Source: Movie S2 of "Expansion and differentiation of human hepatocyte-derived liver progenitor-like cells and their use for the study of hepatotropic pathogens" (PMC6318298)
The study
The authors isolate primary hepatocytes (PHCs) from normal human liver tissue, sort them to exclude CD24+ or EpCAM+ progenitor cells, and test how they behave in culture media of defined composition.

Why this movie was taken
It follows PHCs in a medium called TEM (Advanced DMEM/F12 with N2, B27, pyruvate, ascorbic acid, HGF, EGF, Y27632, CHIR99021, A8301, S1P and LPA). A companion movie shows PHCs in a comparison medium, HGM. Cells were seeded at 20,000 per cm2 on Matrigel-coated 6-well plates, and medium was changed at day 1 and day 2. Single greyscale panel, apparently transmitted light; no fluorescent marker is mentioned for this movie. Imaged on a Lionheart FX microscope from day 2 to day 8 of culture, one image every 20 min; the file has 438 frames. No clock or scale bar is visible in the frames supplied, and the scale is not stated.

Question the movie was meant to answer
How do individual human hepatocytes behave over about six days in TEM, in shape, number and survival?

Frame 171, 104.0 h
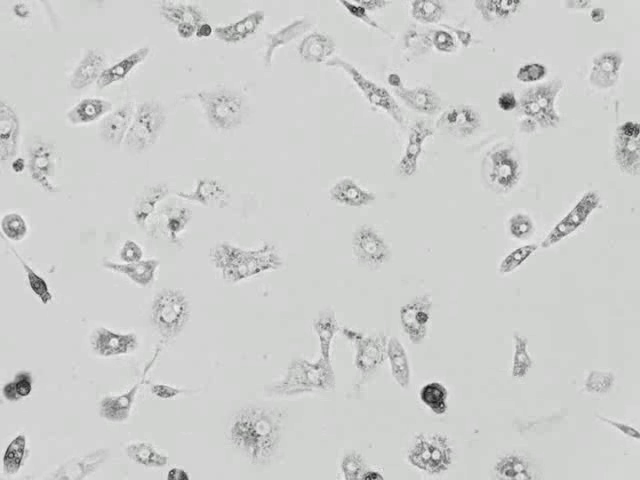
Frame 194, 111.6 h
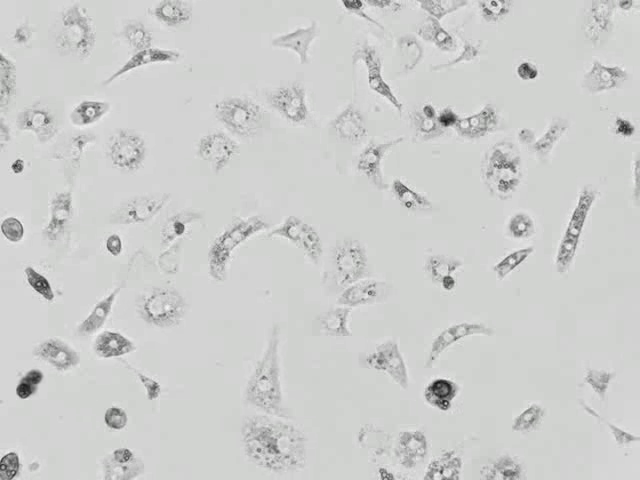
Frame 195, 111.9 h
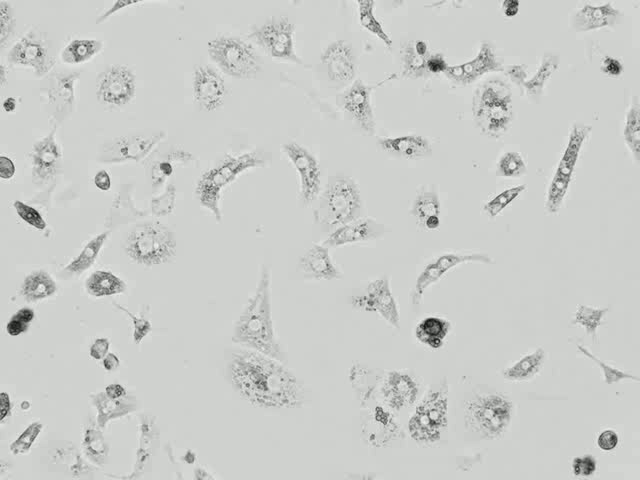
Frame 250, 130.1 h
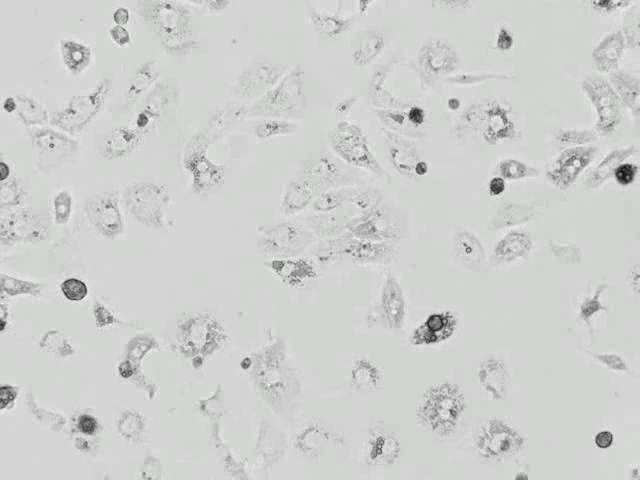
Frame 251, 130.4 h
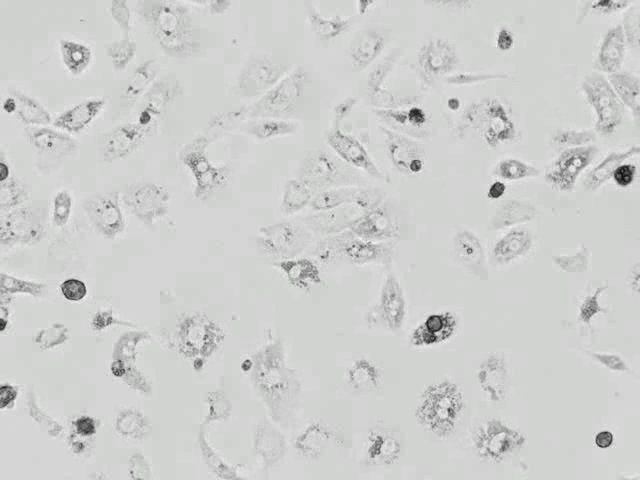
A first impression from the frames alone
Very thin, vesicle-poor cells appear early and may supply much of the later growth. Faint, almost transparent sheets and outlines are visible from about 88.9 to 101.4 h, when most neighbours are still dense and vesicle-rich. Later the field is dominated by thin pale cells, while dark, granule-laden broad cells persist mainly on the right. The cell that divides at 111.9 h was already flat and pale before rounding, and its daughters are pale by 113.6 h; the divisions at 188.4-189.4 h are also in thin cells. The usual reading is that vesicle-rich hepatocytes thin out. An alternative the movie cannot exclude is selective expansion of a pale subset, either early-converting hepatocytes or residual non-hepatocytes. Divisions of vesicle-rich cells (about 114.9 and 140.6 h) show that the subset cannot be the only source. The expansion bias is inference.

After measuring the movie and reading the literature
Granule-bearing liver cells divide too; origins untraced
In this film of human liver cells, 13 of 29 picked divisions were in granule-bearing cells and 8 of 29 in nearly transparent ones; dividing cells were somewhat paler than their neighbours, and none was traced back to a day-2 ancestor.

The test that would decide this question, a lineage tree from day 2, could not be completed: 0 of 29 dividing cells were traced to a day-2 ancestor. Whether a pale subset supplies the later layer therefore stays open. What the movie does show is narrower.

The pale cells are real. Nearly transparent sheets lie near the named spindle at frames 122-166, and one comes from a faint patch visible days earlier. A tailed, vesicle-free, motile cell is at the right edge from the first frame. Their identity cannot be read from grey images. Only one division, at frame 186, may be of such a ghost, and a second ghost nearby makes it doubtful.

I picked 29 divisions in TEM, three of them doubtful. By eye 13 mothers carried granules just before rounding, 8 were nearly transparent, 6 were intermediate and 2 unclear. No division was seen in the 46 HGM strips shown, although HGM has pale thin cells too. Two of the first reader's examples are reversed: the mother near 114.9 h is rather pale and those near 189 h carry granules.

Measured against hand-marked neighbours, mothers lean pale: 6 of 25 above the median burden, or 6 of 22 without doubtful events. Single periods give p 0.08-0.10; a sign test I did by hand on the pooled counts gives about 0.015 and 0.05, and about 0.12 after removing two poorly placed mothers. This speaks against my preferred account, but is fragile and unblinded. An automatic comparison gave a far larger difference and was wrong.

Thinning occurs without division: one followed granular cell fell from 6.5 to 3.8 before dividing, unevenly, and the median of flat cells fell threefold between frames 190 and 300. Some of the visible paling is handling and display.

I favour, at about 60%, hepatocyte-derived cells that thin and divide, with growth before mitosis giving the pale lean. Cause and ancestry are inference. A faster-dividing pale hepatocyte subset is about 30%, non-hepatocytes about 10%.

The source paper already reports unequal division and supports hepatocyte origin by sorting and GFP tracing, but not vesicle content in the parts I read. Takeover by non-parenchymal cells (PMC6731094) and expansion from a minority subset (PMC9708838) are known in related cultures. What remains new is the vesicle ranking of 25 mothers in one field, which needs a blinded, fully traced repeat with hepatocyte label and lipid stain.

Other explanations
(1) A faster-dividing, early-converting hepatocyte subset supplies more than its share: about 30%. For: mothers at the 27th-31st percentile; 6 of 25 above the median; the paper's unequal progeny numbers. Against: no single period significant, 13 of 29 mothers granular by eye, result fragile to two badly placed mothers, no division rates per class.
(2) Residual non-hepatocytes supply much of the growth: about 10%. For: ghost-thin cells from day 2; a comparable human protocol was overrun by non-parenchymal cells in adult lots (PMC6731094). Against: about two such objects traced, 1 of 29 divisions (doubtful) in a ghost; paper's sorted cells 99.8% ASGPR1+, 99.2% ALB+ at day 0, and TBG-GFP, puromycin-selected cells give similar cultures. Not tested in this field.
(3) Handling and display contribute to the impression of a paler field: dark loose cells vanish in both media around frames 114-116, contrast drops at 359. It cannot explain the decline between frames 190 and 300 alone.

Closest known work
Nearest: PMC6318298 (source; passages and Figs 1, S1-S3 opened): same movie, unequal division and hepatocyte origin; no vesicle scoring. PMC6731094 (human CLiPs, passages read): SAME concern that non-parenchymal or THY1+ cells take over; DIFFERS in serum, donors, and no vesicle scoring. PMC9708838 (IL6 mouse hepatocytes, passages read): SAME idea of a minority subset (2c, about 4% to 30%; sorted 2c grow about 30-fold) carrying expansion; DIFFERS, mouse and ploidy. PMC5387414 (search opening only, not opened): rat CD44+ small hepatocytes. Left as new: the ranking of 25 mothers by vesicle burden against neighbours, with a fragile pale lean, in one field.

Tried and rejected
Automatic comparison population put nearly all mothers near the 1st percentile (p about 5e-6); its overlay shows that it marked halos of dead cells and missed pale cells, so it was discarded. First division detector mostly returned moving granular cells. A check returned no output; rerun as a check. Candidate viewing was incomplete: about 276 of 367 TEM candidates of the last detector and most of 164 pair candidates were seen, so recall is unknown and faint mitoses may be missed. Divisions after frame 345 (380, 421, 427, 429) were not ranked by a check: no hand-marked population there. Event 267 and the edge event at 397 dropped. Marking and classification were not blinded. Full back-tracking failed because cells are motile, cross the edges, and the field jumps.

